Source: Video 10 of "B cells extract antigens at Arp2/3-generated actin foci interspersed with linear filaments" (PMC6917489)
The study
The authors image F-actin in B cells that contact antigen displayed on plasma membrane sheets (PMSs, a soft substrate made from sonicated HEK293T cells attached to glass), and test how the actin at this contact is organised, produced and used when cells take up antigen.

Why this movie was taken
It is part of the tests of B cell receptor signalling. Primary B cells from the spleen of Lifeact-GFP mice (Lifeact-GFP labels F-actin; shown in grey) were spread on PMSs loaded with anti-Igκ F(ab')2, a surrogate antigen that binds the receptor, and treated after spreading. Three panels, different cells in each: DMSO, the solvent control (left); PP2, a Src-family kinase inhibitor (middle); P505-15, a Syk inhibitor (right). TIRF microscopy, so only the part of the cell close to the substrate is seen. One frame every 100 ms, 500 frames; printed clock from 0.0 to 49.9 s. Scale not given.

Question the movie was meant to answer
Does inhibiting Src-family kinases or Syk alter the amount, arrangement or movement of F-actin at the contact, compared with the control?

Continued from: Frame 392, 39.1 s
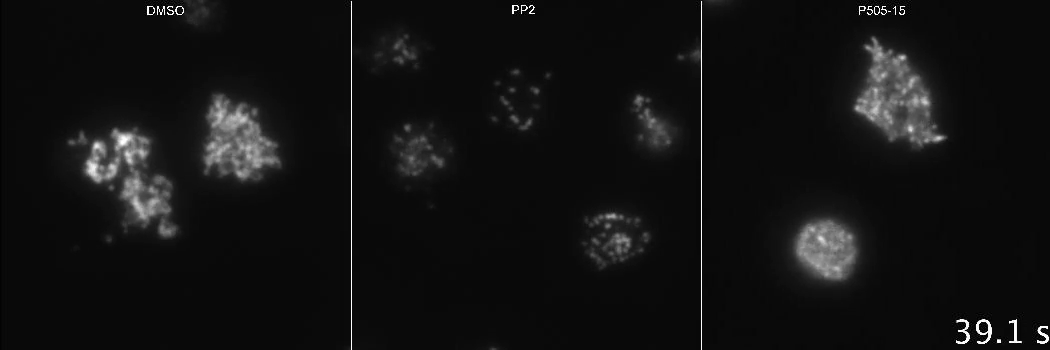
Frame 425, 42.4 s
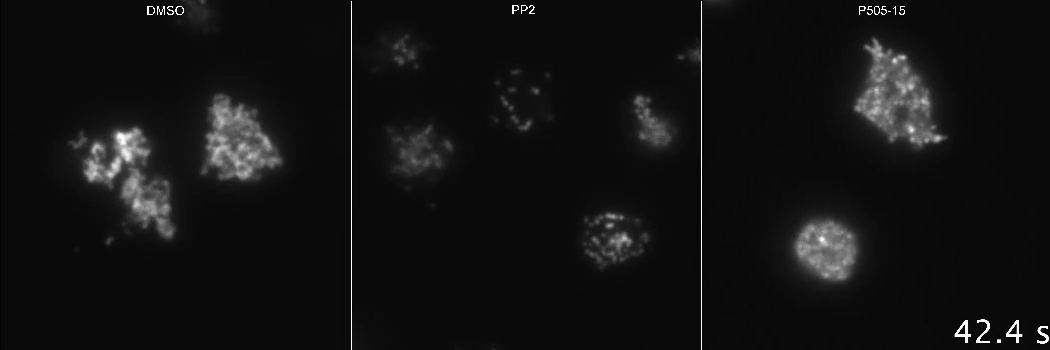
Control cells shift actin assembly between neighbouring sites without changing their overall contact much, so each structure is a brief state of one network. In the lower cell of the cluster, the lobe closes into a small ring by about 40.8 s, then broadens at its neck and merges into a tapered corner by 42.4 s. F-actin also fills the side facing the small cells, while the loop opposite fades. Assembly along the neck probably reconnects the lobe, although membrane settling onto the substrate could contribute.

The small cell with the upper focus holds it for over three seconds and extends it inward as a dense band, which suggests sustained nucleation or filament clustering. Its partner's crescent thins and lengthens an arm toward it, nearly restoring their link. The large cell's upper interior thins to haze while mesh persists below it and along the margin.

Under PP2, the formerly streaked cell's brighter puncta fade into short, faint streaks over haze, and the most punctate cell packs puncta into a dense central cluster, so actin can still gather locally without a contact-wide mesh. Syk-inhibited cells keep dense actin and their outlines; a focus brightens in the rounder one, and a central gap sharpens in the spiky one.

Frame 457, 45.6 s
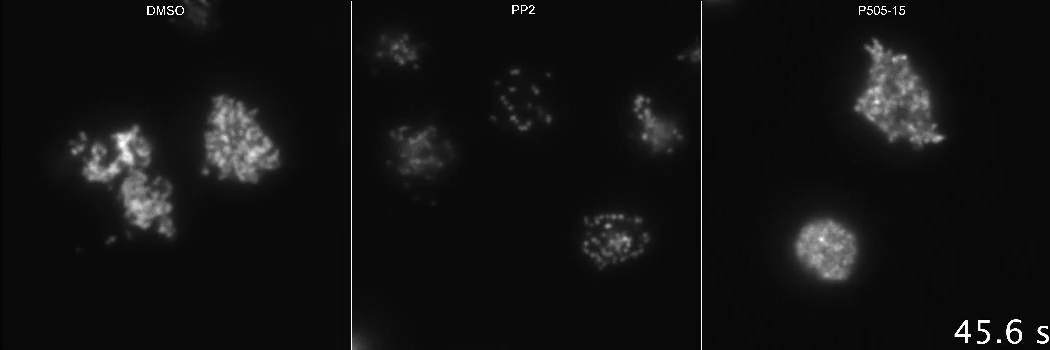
Control cells can concentrate actin into one lasting assembly while thinning the mesh beside it, as if the two compete for a shared pool of subunits or nucleators, though that is a guess. In the small cell with the dense band, the band persists throughout, now more than six seconds after its focus appeared. A spike sharpens from its upper end as the mesh on its outer side dims, so filament bundling or clustering may contribute alongside nucleation. Its partner's arm reaches the band by about 43.5-44 s, restoring the actin link. In the lower cell, F-actin forms a loop around a gap by about 44 s that then partly fills, while the tapered corner thins. The large cell's mesh resolves into short strands within the same footprint.

Under PP2, the formerly streaked cell stays hazy, and short streaks in the upper central cell round up into puncta; no mesh forms. Syk-inhibited cells keep dense actin and their outlines, with minor rearrangement of foci.

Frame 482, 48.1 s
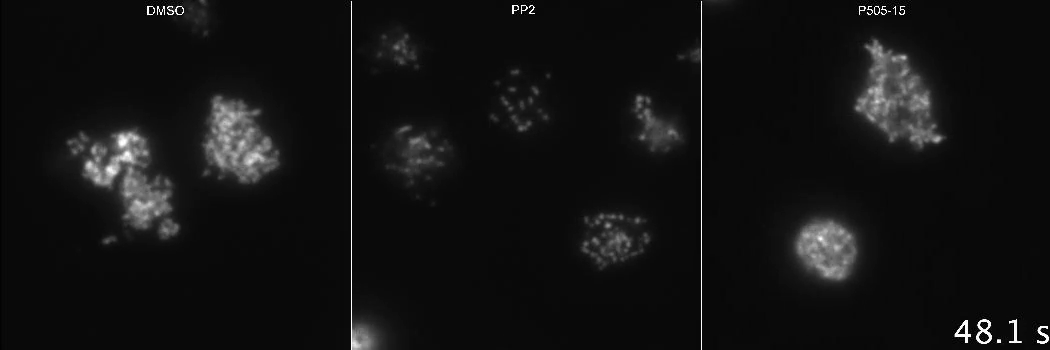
Control cells build a lobe of actin at a favoured site for at least the third time, which strengthens the idea that local membrane shape or signalling biases assembly there. The lower cell's tapered corner rounds up by about 46.8 s and becomes a compact, ring-like lobe, almost separated from the main mesh by 48.1 s, as at 30.8 and 39.1 s. Neck disassembly plus nucleation around a bulge could produce this, as could a projection folding onto the substrate. In the small cell, the long-lived band splits into two foci by about 46.8 s and its spike shortens, so even this assembly is being dismantled. The large cell gains a bright streak near its lower margin from about 47.3 s.

Under PP2, the formerly streaked cell again swaps haze for short streaks, without dense mesh, and the upper central cell gains puncta inside its ring. A cell at the field's edge, a fluctuating haze since about 44.5 s, sharpens into a bright, ring-like contact between 47 and 48.1 s, probably by settling into the TIRF field; it is cut off by the frame, so its actin arrangement cannot be judged. The spiky Syk-inhibited cell opens central gaps while keeping its outline; the rounder one stays dense.

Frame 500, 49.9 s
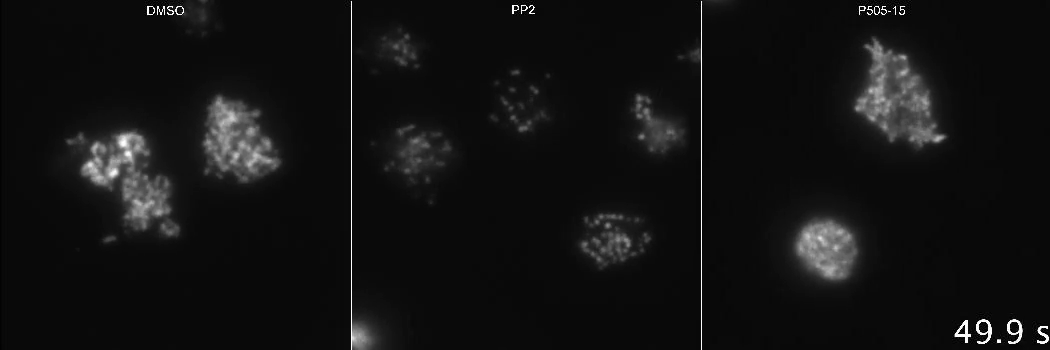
Control cells are still turning over contact actin as the recording ends, with each structure at a different stage. In the small cell whose band had split, the two foci persist while F-actin curves into an arc around a clearer gap and the mesh on the lower outer side thins, probably through local assembly beside filament loss. The lower cell's lobe keeps its ring-like form, so it is briefly stable, and the large cell's lower streak weakens within an unchanged footprint.

Under PP2, the formerly streaked cell's streaks shorten to puncta over haze, and the most punctate cell keeps its central cluster. Syk-inhibited cells stay dense: the spiky cell's main gap remains open and the rounder cell's brightest focus dims.

Over 50 s, actin in the resident PP2-treated cells never became a dense mesh, supporting a role for Src-family activity in its amount and organisation, although the formerly streaked cell's signal rose by about two-thirds. Syk inhibition left dense actin whose foci held their places longer than the control's: 40-59% were still in place after five seconds, against 12-17%, allowing for chance overlap. Few cells and no pre-drug frames limit this conclusion.

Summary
Primary B cells gripping anti-Igκ on a membrane sheet keep a contact actin network. From other work, receptor-proximal Src-family kinases and Syk (PMC6591008) signal to actin nucleators such as Arp2/3. Control cells held a dense mesh of foci, strands and gaps that remodelled within seconds while the large cell's footprint barely changed. In a small control cell, a focus formed at about 4.9-5.8 s and faded by 8.4 s; a ring filled by 21.4 s and reopened by 24.7 s. The lower cell shrank a deep gap to a small hole by 32.2 s while it lost actin along one side from about 31 to 37 s. Assembly balanced by disassembly probably explains this, although membrane moving within the TIRF field could contribute. PP2-treated cells held mostly separate puncta from 0.0 to 49.9 s. One cycled between puncta, streaks, projections and a curved chain of foci while its signal rose by about two-thirds; another packed puncta into a central cluster by 42 s. None of these resident cells built a dense mesh. Syk-inhibited cells kept abundant actin and nearly fixed outlines while their foci rearranged slowly; in the spiky one, a thinned region refilled by 24.7 s, but a gap that opened about then stayed open.

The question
The movie answers partly. For Src-family kinases, amount and arrangement clearly differ: PP2-treated cells show sparse puncta where controls show mesh, at 0.0, 24.7 and 49.9 s alike. Syk inhibition left no obvious deficit of actin, although its foci stand out more on a continuous background.

Movement also differs. Allowing for chance overlap, 12-17% of control foci were still in place five seconds later, against 40-59% in the two Syk-inhibited cells and 22-74% in the PP2-treated cells, where the formerly streaked cell was lowest. Antigen-engaged cells in Video 9 of the same study gave 20-27%, close to this control. Ongoing Syk activity thus seems unnecessary for keeping actin, but may speed its turnover. This is provisional: there are few cells, no pre-drug frames, no measure of filament exchange, display scaling that may differ between panels, and no check of drug efficacy or specificity. Partial detachment could also dim actin under PP2.

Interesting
1. Actin signal rose in four of five PP2-treated cells, by 18-65%, while it fell by 4-29% in control cells and about 25% in Syk-inhibited cells, where bleaching contributes. The rise is clear; its cause is not. Src-independent assembly, partial escape from the drug or cells settling closer could each explain it. Longer movies with a membrane marker and repeated drug would help.

2. In B cells on antigen-coated gels, antigen lengthened the lifetime of actin patches (PMC6599028), so weaker signalling might be expected to shorten focus lifetime; here the Syk-inhibited foci lasted longer. Syk might drive disassembly or renewal as well as assembly, or these cells may simply be well anchored, since the spiky cell's margin also stayed fixed throughout. Confidence is moderate for the difference, low for the cause. Tracking foci before and after drug, and in Syk-deficient cells, would test it.

3. The lower control cell formed a ring-like lobe near the same corner at about 30.8, 39.1 and 48.1 s, with a hazier lobe there near 11 s. Local membrane shape or signalling may favour repeated assembly. The recurrence is fairly certain in this one cell; its cause and any regular rhythm are not. Membrane, Arp2/3 and antigen labels would separate nucleation from a folding projection.

